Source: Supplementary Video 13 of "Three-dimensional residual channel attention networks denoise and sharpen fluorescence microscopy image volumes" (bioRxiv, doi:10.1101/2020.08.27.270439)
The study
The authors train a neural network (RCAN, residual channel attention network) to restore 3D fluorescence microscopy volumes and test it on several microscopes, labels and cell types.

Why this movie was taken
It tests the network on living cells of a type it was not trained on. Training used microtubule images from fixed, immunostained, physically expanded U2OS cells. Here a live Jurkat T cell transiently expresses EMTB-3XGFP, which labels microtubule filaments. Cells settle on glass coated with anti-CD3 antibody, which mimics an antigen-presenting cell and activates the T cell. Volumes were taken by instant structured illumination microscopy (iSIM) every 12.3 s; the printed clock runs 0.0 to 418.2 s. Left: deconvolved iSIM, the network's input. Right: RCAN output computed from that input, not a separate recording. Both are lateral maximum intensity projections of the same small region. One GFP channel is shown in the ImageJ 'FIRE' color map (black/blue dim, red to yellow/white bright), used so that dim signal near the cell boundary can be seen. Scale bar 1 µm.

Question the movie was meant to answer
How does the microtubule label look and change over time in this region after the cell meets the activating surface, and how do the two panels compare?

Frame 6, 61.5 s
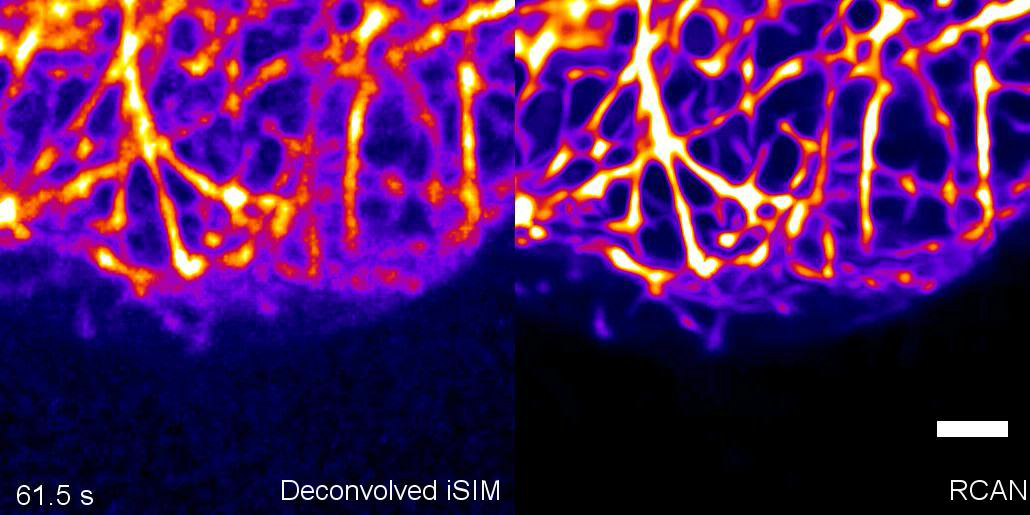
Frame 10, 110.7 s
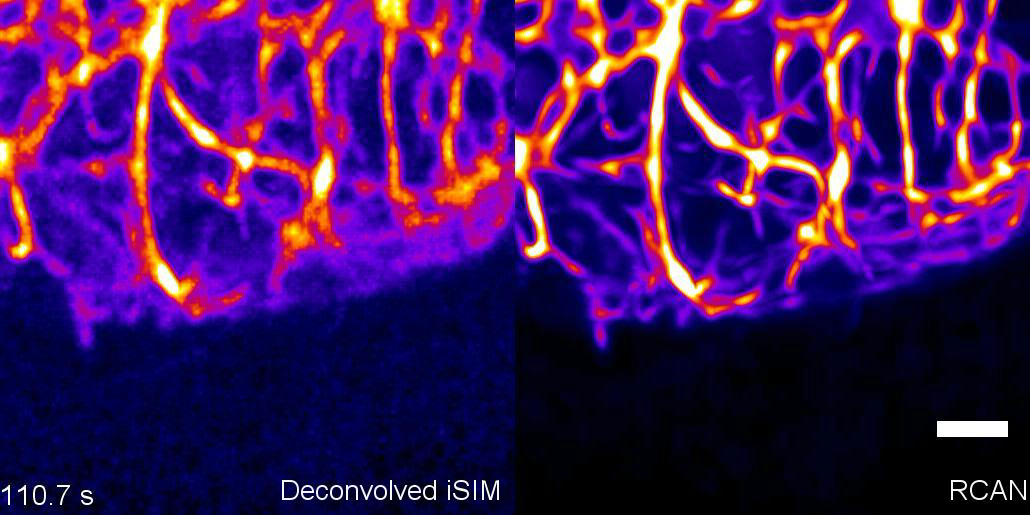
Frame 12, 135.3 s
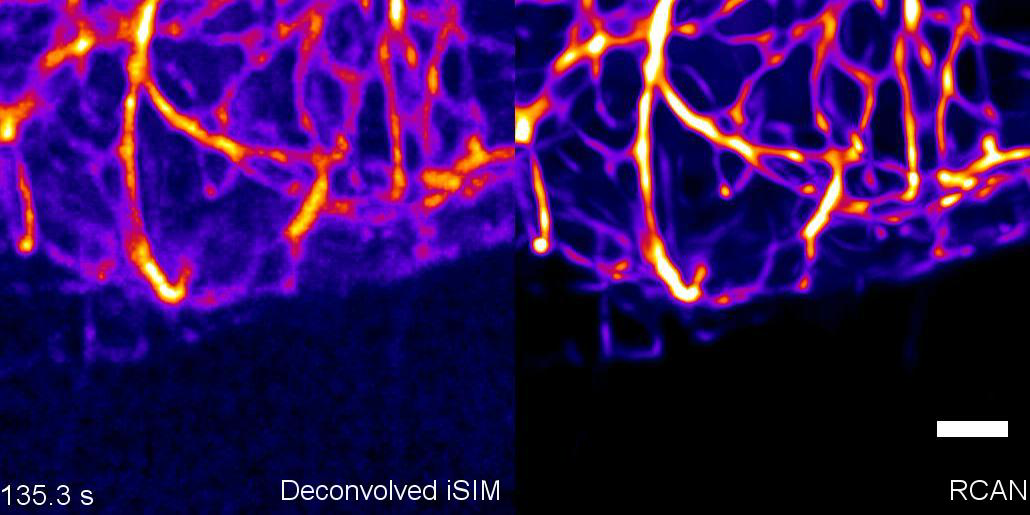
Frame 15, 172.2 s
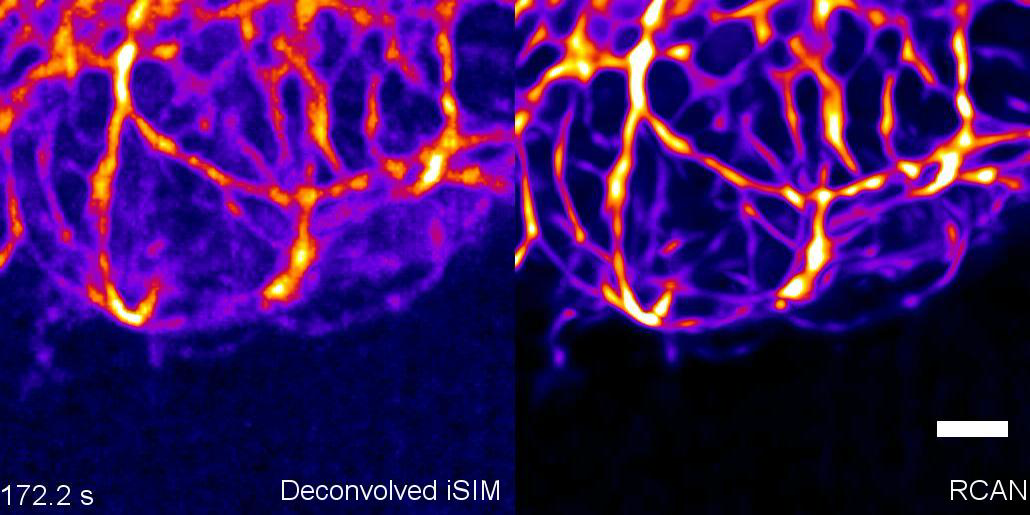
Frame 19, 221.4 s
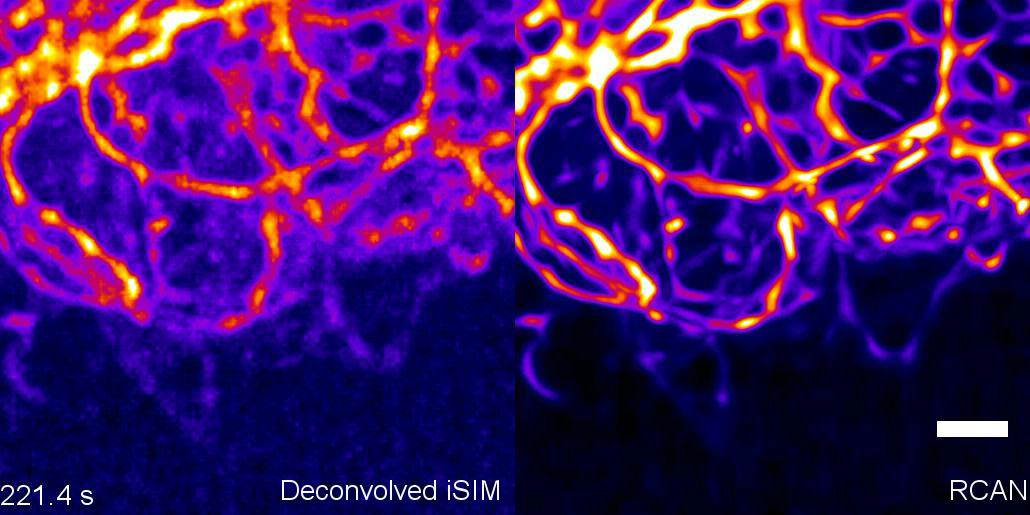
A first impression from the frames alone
A bundle end stays pinned at one cortical spot for about two minutes while the rest of the track swings and detaches. Seen: from about 86 s the long track's outer end stays within roughly 0.5-1 µm of one site on the margin. Meanwhile the node moves, the tip folds into a V-shaped hook that lasts to about 197 s, the neighbouring strand unzips, and the inner part swings about 1 µm. Known: single dynamic plus ends usually grow or shrink by micrometres within such a time. Inference: the end may be captured at the cortex, with the hook formed by compression against that anchor, and the track later pivots about it. The end of a multi-filament bundle could instead look fixed while individual filaments exchange, or the margin could be only a geometric barrier.

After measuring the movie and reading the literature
Bundle tip lingers at margin; pinning not shown
In one spreading T cell, the outer end of a thick microtubule bundle stays unusually still at the cell margin for about one minute and then slides along it, but whether the cell holds it there or the edge merely stops it cannot be told from this movie.

What decides this question could not be tested here: the 3D path of the track, and markers for plus ends, membrane, actin or dynein. What follows is one bundle end in one cell, seen in projection.

When a T cell lands on an activating surface, thick microtubule bundles run from around the nucleus to the margin of the cell body. The first reader saw one end stay put from about 86 s for two minutes while the rest swung and a hook formed, and suggested capture by the cortex.

Part of that is real. In frames 8-13 the tip varies by only 0.12 µm rms, and none of 41 other features tracked the same way is as still (median 0.24 µm). This went against my first reading. It is also the quietest of 16 windows for that tip, and features in one cell are not independent.

The two-minute version fails. Over frames 8-17 the tip varies by 0.32 µm and 10 of 40 features match it. After frame 13 it slides about 0.6 µm along the margin; it had slid 1.0 µm in the first 25 s. Its range equals the shaft's (0.84 and 0.85 µm), and node and tip travel together (x r = 0.88, y r = 0.94). Of two other ends at the margin, one is steadier than this tip and one less steady. The tip follows the cell edge over frames 1-17, but not securely within frames 8-17.

The hook is seen, yet side arms exist in frames 2 and 5. The node-tip distance changes little as the hook appears and shortens by 0.3 µm only in frames 14-17, so compression is possible late but does not explain its start.

In the axial movie, one hand-chosen bundle of the same cell also has a steadier foot than shaft (0.65 against 1.43 µm). That suits capture and an edge barrier alike. The cell is a steep-walled cup, so a projected fold may contribute; I could not place this track in depth. The second cell offers no testable end.

I favour an end stopped or bent at the edge (about 65%) over transient capture (about 20%). The source paper already suggests that bundles may be anchored to the actin cortex, while its figure skips the quiet minute. In Jurkat cells on anti-CD3, single plus ends were reported to pause (44.2%) or stay fixed while the shaft buckles (40.9%). What is left as new is one bundle-sized, minute-long example with its cause untested.

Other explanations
1. Transient cortical capture of the end, about one minute (about 20%). For: 0 of 41 features as still in frames 8-13; a second bundle in the axial view has a steadier foot than shaft. Against: the quiet spell is the best of 16 windows; slides before and after; no molecular marker.
2. Capture for the full two minutes with pivoting (about 5%). Against: 10 of 40 features equally steady in frames 8-17; tip range equals shaft range.
3. Projection fold at a steep wall (may contribute, about 40%). For: cup-shaped cell, bright tip, side arms that come and go. Against: near-saturated display; the track could not be placed in z (best r 0.13, rivals 0.10-0.12).
4. Hook from compression against an anchor (about 15%). For: chord shortens 0.3 µm in frames 14-17. Against: the hook is present before that, and arms exist in frames 2 and 5.
5. Filament exchange at a steady bundle end (may contribute, about 40%); EMTB marks the lattice, so untested.
6. Drift or RCAN invention as sole cause (under 3%): input shows it; drift moves the field, not the quiet tip.

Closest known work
Nearest, opened: PMC7817182. Jurkat on anti-CD3, GFP-tubulin, TIRF: of single plus ends reaching the periphery 44.2% paused and 40.9% buckled, the end stationary while the shaft was pushed into a loop; pauses 8.3 +/- 5.6 s. Same: cell line, surface, stationary end with deforming shaft. Left as new: a multi-filament bundle end, about 60 s, one event in one cell, in projection.
PMC6608937 (opened): dynein accumulates at the T cell synapse and pulls on microtubules; bundle ends not measured in the passages read.
Abstract only: PMC6261991, CLIP-170 and dynein; PMC2586653, Jurkat centrosome positioning under altered microtubule stability.
Yi et al. 2013 (end-on capture-shrinkage) met only as a citation in PMC7817182; not found by search.

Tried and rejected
My first reading, that the tip is no steadier than anything else, failed for frames 8-13 (0 of 41 features as still) and held only for frames 8-17 (10 of 40). Placing the track in z by matching crop columns to Video 12 failed. Tip brightness as proof of an end-on bundle: display near saturation. A looser edge detector caught protruding filaments and was replaced. Whole-image registration was noisy. An extra step failed in a check and was redone. Counting the V in Video 14 as a repeat was dropped.

